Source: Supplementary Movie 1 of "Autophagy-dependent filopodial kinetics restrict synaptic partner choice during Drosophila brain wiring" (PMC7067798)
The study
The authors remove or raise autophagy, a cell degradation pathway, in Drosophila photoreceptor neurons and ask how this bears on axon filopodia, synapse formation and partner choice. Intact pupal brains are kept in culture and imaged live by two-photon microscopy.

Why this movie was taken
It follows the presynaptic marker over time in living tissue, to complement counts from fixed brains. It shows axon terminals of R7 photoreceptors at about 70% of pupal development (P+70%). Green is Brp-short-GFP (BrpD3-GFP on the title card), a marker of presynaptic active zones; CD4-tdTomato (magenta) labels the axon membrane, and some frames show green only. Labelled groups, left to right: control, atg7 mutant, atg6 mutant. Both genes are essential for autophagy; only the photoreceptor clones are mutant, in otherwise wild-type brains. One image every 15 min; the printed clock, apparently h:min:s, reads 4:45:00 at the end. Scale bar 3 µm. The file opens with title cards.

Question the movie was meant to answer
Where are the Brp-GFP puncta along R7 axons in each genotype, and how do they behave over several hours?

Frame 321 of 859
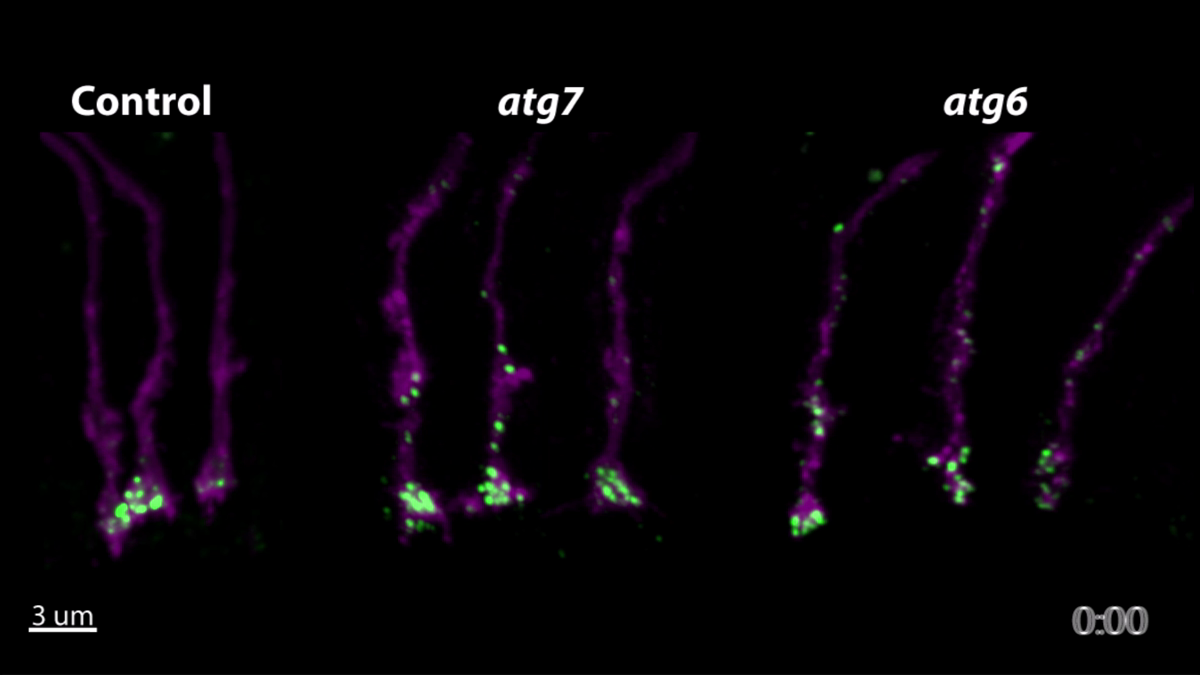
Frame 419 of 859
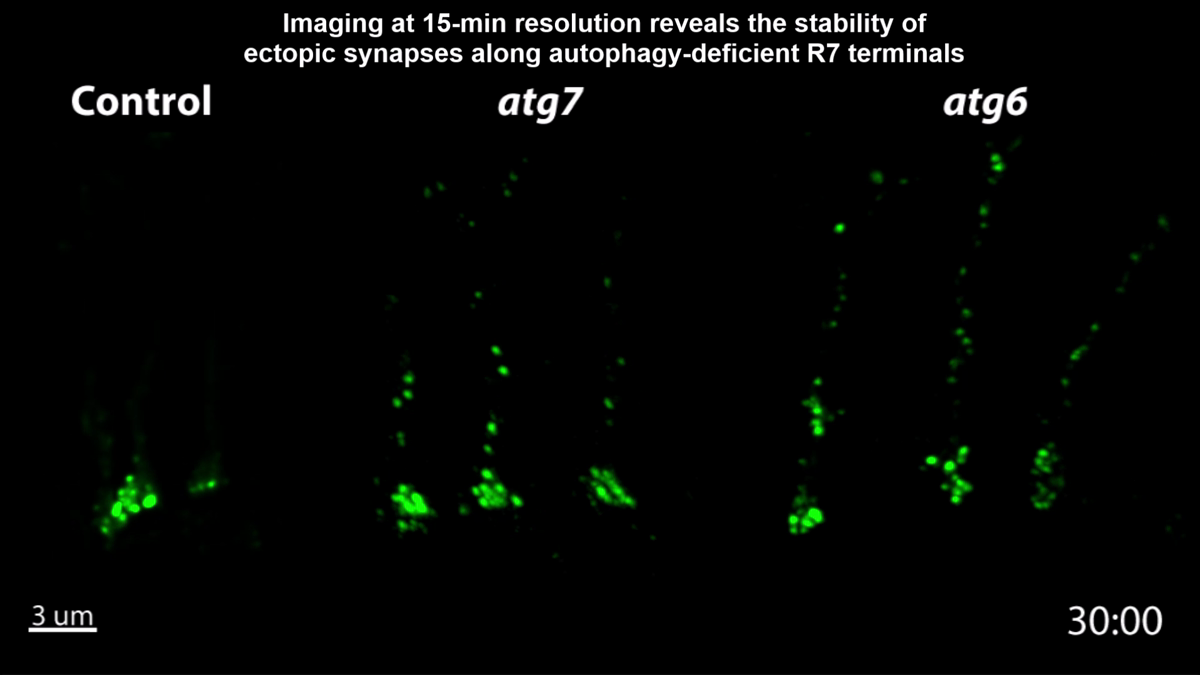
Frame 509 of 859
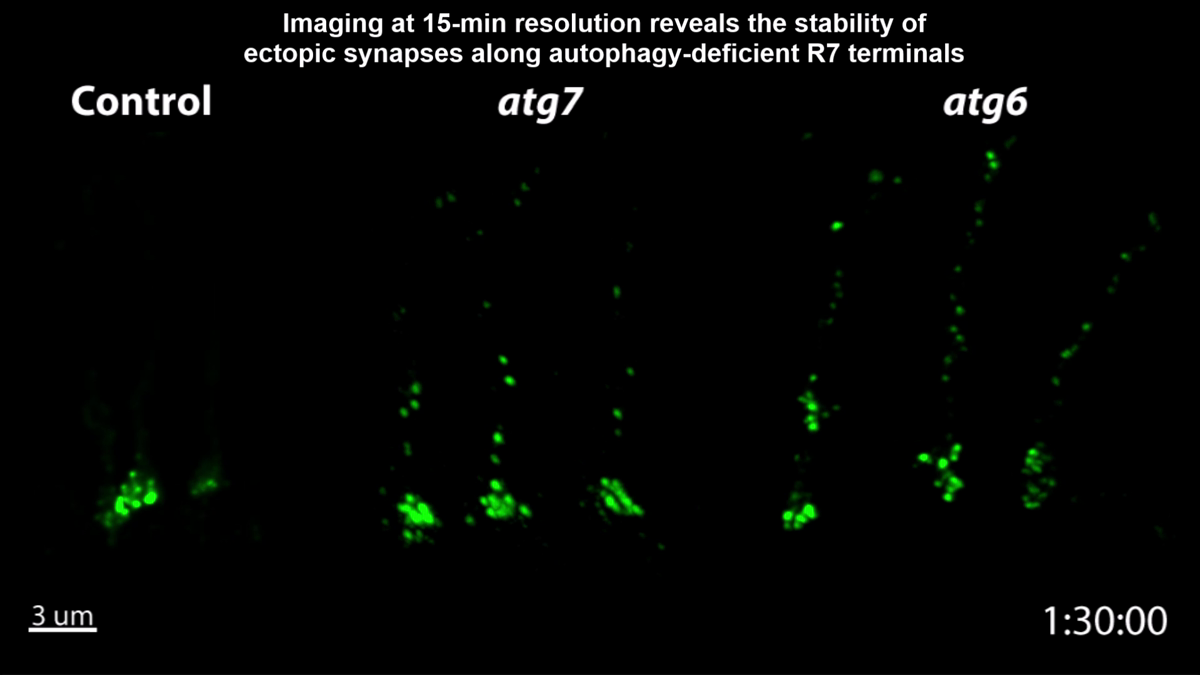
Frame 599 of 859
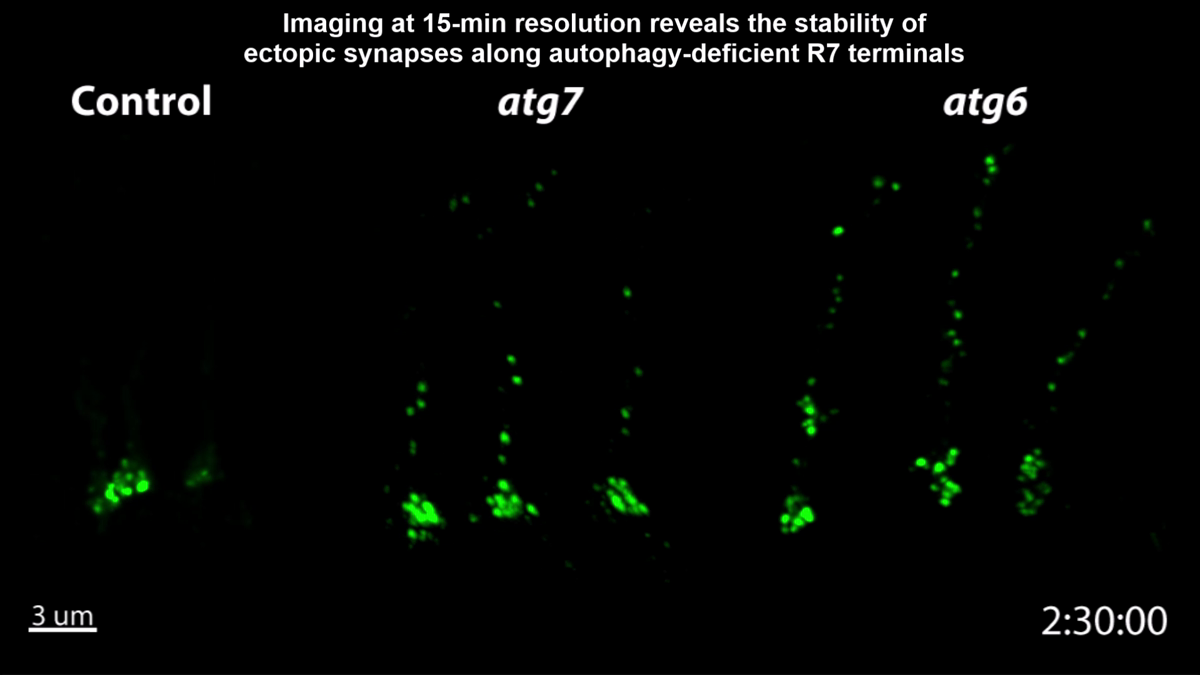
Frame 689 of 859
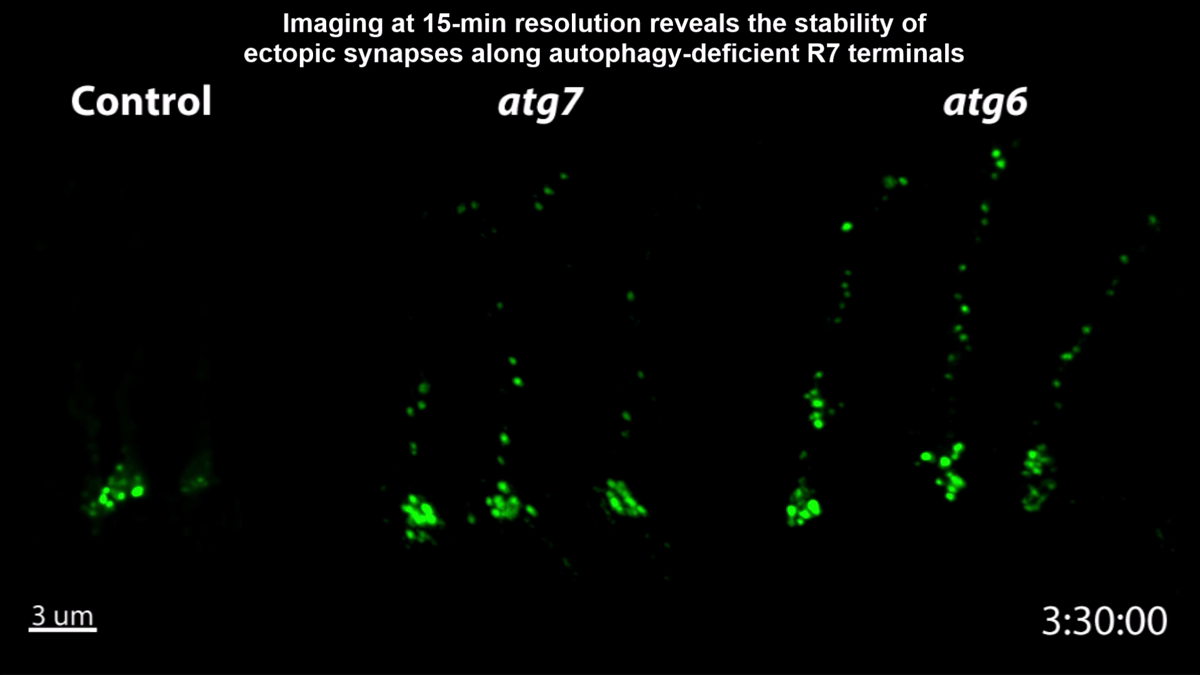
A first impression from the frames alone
Ectopic Brp may fall in depth bands shared by neighbouring axons rather than at random heights. Seen: the first and second atg7 axons both have strong puncta in a lower-shaft band and weaker puncta at a similar level near the top of the imaged shaft, with sparser Brp between. The first atg6 axon also has a lower cluster and sites near the top. Known: the medulla is layered, with different cell types branching at different depths. Inference: ectopic scaffolds may form where particular layers offer willing partners. Few axons are shown and the second atg6 axon is more evenly beaded, so this could be chance. The notes treat the shaft sites as scattered.

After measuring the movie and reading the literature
Extra synapse-marker spots loosely follow brain layers
Fly photoreceptor axons lacking autophagy carry extra synapse-marker spots that look grouped at two depths in some axons, but the six mutant axons in this movie do not separate this from chance, and the paper already counts such spots layer by layer in many more axons.

R7 photoreceptors normally make most of their synapses at the axon tip, in medulla layer M6. Without autophagy they gain Brp puncta, marks of presynaptic active zones, along the shaft. Do those extra puncta share depth bands between axons?

The decisive test cannot be run here: the movie has no layer marker. The test that could be run mostly came out against the claim. Scanning for the fullest 3 µm window, with the choice of window allowed for, finds no shared band in six mutant axons (18 of 48 puncta, p 0.53; 0.14 and 0.23 at other thresholds). Three atg7 axons from one recording give 9–12 of 14–21 puncta, p 0.03–0.08; three atg6 axons give nothing.

What the reader saw does exist. The first two atg7 axons carry lower-shaft puncta and a group at 13.6–15.1 µm, and the first atg6 axon has a looser version. But puncta lie between the groups, two of six axons have none above 12 µm, and the picked pair aligns no better than shifted puncta (p 0.13–0.32). Power is low: planted bands were found 33–77% of the time. Bright sites stay in place by eye; automatic linking follows 32 of 48, but links 36% of decoys, so it adds little.

I also asked whether the lower group sits on a swelling. Axon width profiles align across nine axons, three of them controls, with the main peak at 5.3–5.9 µm in six to eight of nine, fitting the R7 varicosity known from live imaging (PMC4728134). Puncta first appeared to favour wide stretches. With the rows holding puncta masked, the link was lost (p 0.21). I do not keep it.

The source paper did the larger experiment. With depth normalised to nCad, Fig. 2h counts Brp per layer in 22–30 adult terminals: M6 and M5 highest, a smaller M1 peak, few in M2–M4. Its text relates ectopic sites to layers holding the dendrites of aberrant partners. Fig. 7 shows similar relative profiles in control and mutants, from which the authors infer one threshold along the terminal. Supplementary Figs 2h and 5a show example axons like those in the movie.

So unequal depth is supported by the paper, in adults; a mutant-specific choice of layers is not. I put 65% on this known bias contributing to the pattern here, with chance sharpening it. The assignment to M3–M5 and M1, and any role of partners, is untested in this movie. Little is left as new.

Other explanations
1) Chance clumping alone. FOR: corrected scan p 0.14–0.53 for six axons, picked pair p 0.13–0.32, atg6 p up to 0.91. AGAINST: atg7 alone p 0.03–0.08 (three axons, one recording); low power; non-uniform depth in 22–40 fixed terminals. 0.25.
2) Capture at the mid-shaft swelling. FOR: the swelling is shared by mutants and controls; first width test p 0.0002–0.002. AGAINST: lost when punctum rows are left out of the width profile (z 0.11, p 0.207), so local widening at, or bleed-through from, the punctum can explain it (the removal also costs resolution); control template only p 0.03–0.08. 0.10 as a real extra factor.
3) Mutant-specific recruitment by willing partners in certain layers. FOR: aberrant partners with M1 and M5 dendrites are labelled most. AGAINST: relative profile same in control and mutants. 0.07.
4) Imaging artefact. Puncta stay by eye over 4:45 and move with their axons; projection tilt could blur heights. 0.03.
(Rivals 2 and 3 can coexist with layer bias.)

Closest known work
Nearest: PMC7067798 (opened, the source): same genotypes, Brp depth in 22–30 adult terminals and layer bias tied to partner layers; it concludes a terminal-wide threshold. Left as new: only P70 live position at single-axon level, which this movie is too small to establish.
PMC3873376 (opened): Brp-short depth profiles in R8 (M0–1 and M3), wild-type R7 (at the terminal) and mistargeted R7, which make sites in some abnormal layers but not all; no autophagy.
PMC4728134 (opened): live R7 axons form a second varicosity and become bipartite by about P50; accounts for a shared mid-shaft swelling; no ectopic Brp in the passages read.
PMC10472837 (opened): short review of the mechanism; passages read have no depth analysis.

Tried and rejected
Pooled 3.5–6.5 µm excess: rejected, window chosen after looking and not upheld by the scan. Link of Brp to swelling: not upheld with punctum rows masked. Per-axon width test: 2 of 6 axons p < 0.05, 4 of 6 not. Significant subset atg7 x3 + atg6-1: chosen after the event. Rigid-drift persistence: false losses of upper puncta. Nearest-neighbour linking as proof of stability: decoys link in 36%. Later time points as replicates: rejected, the same sites remain.

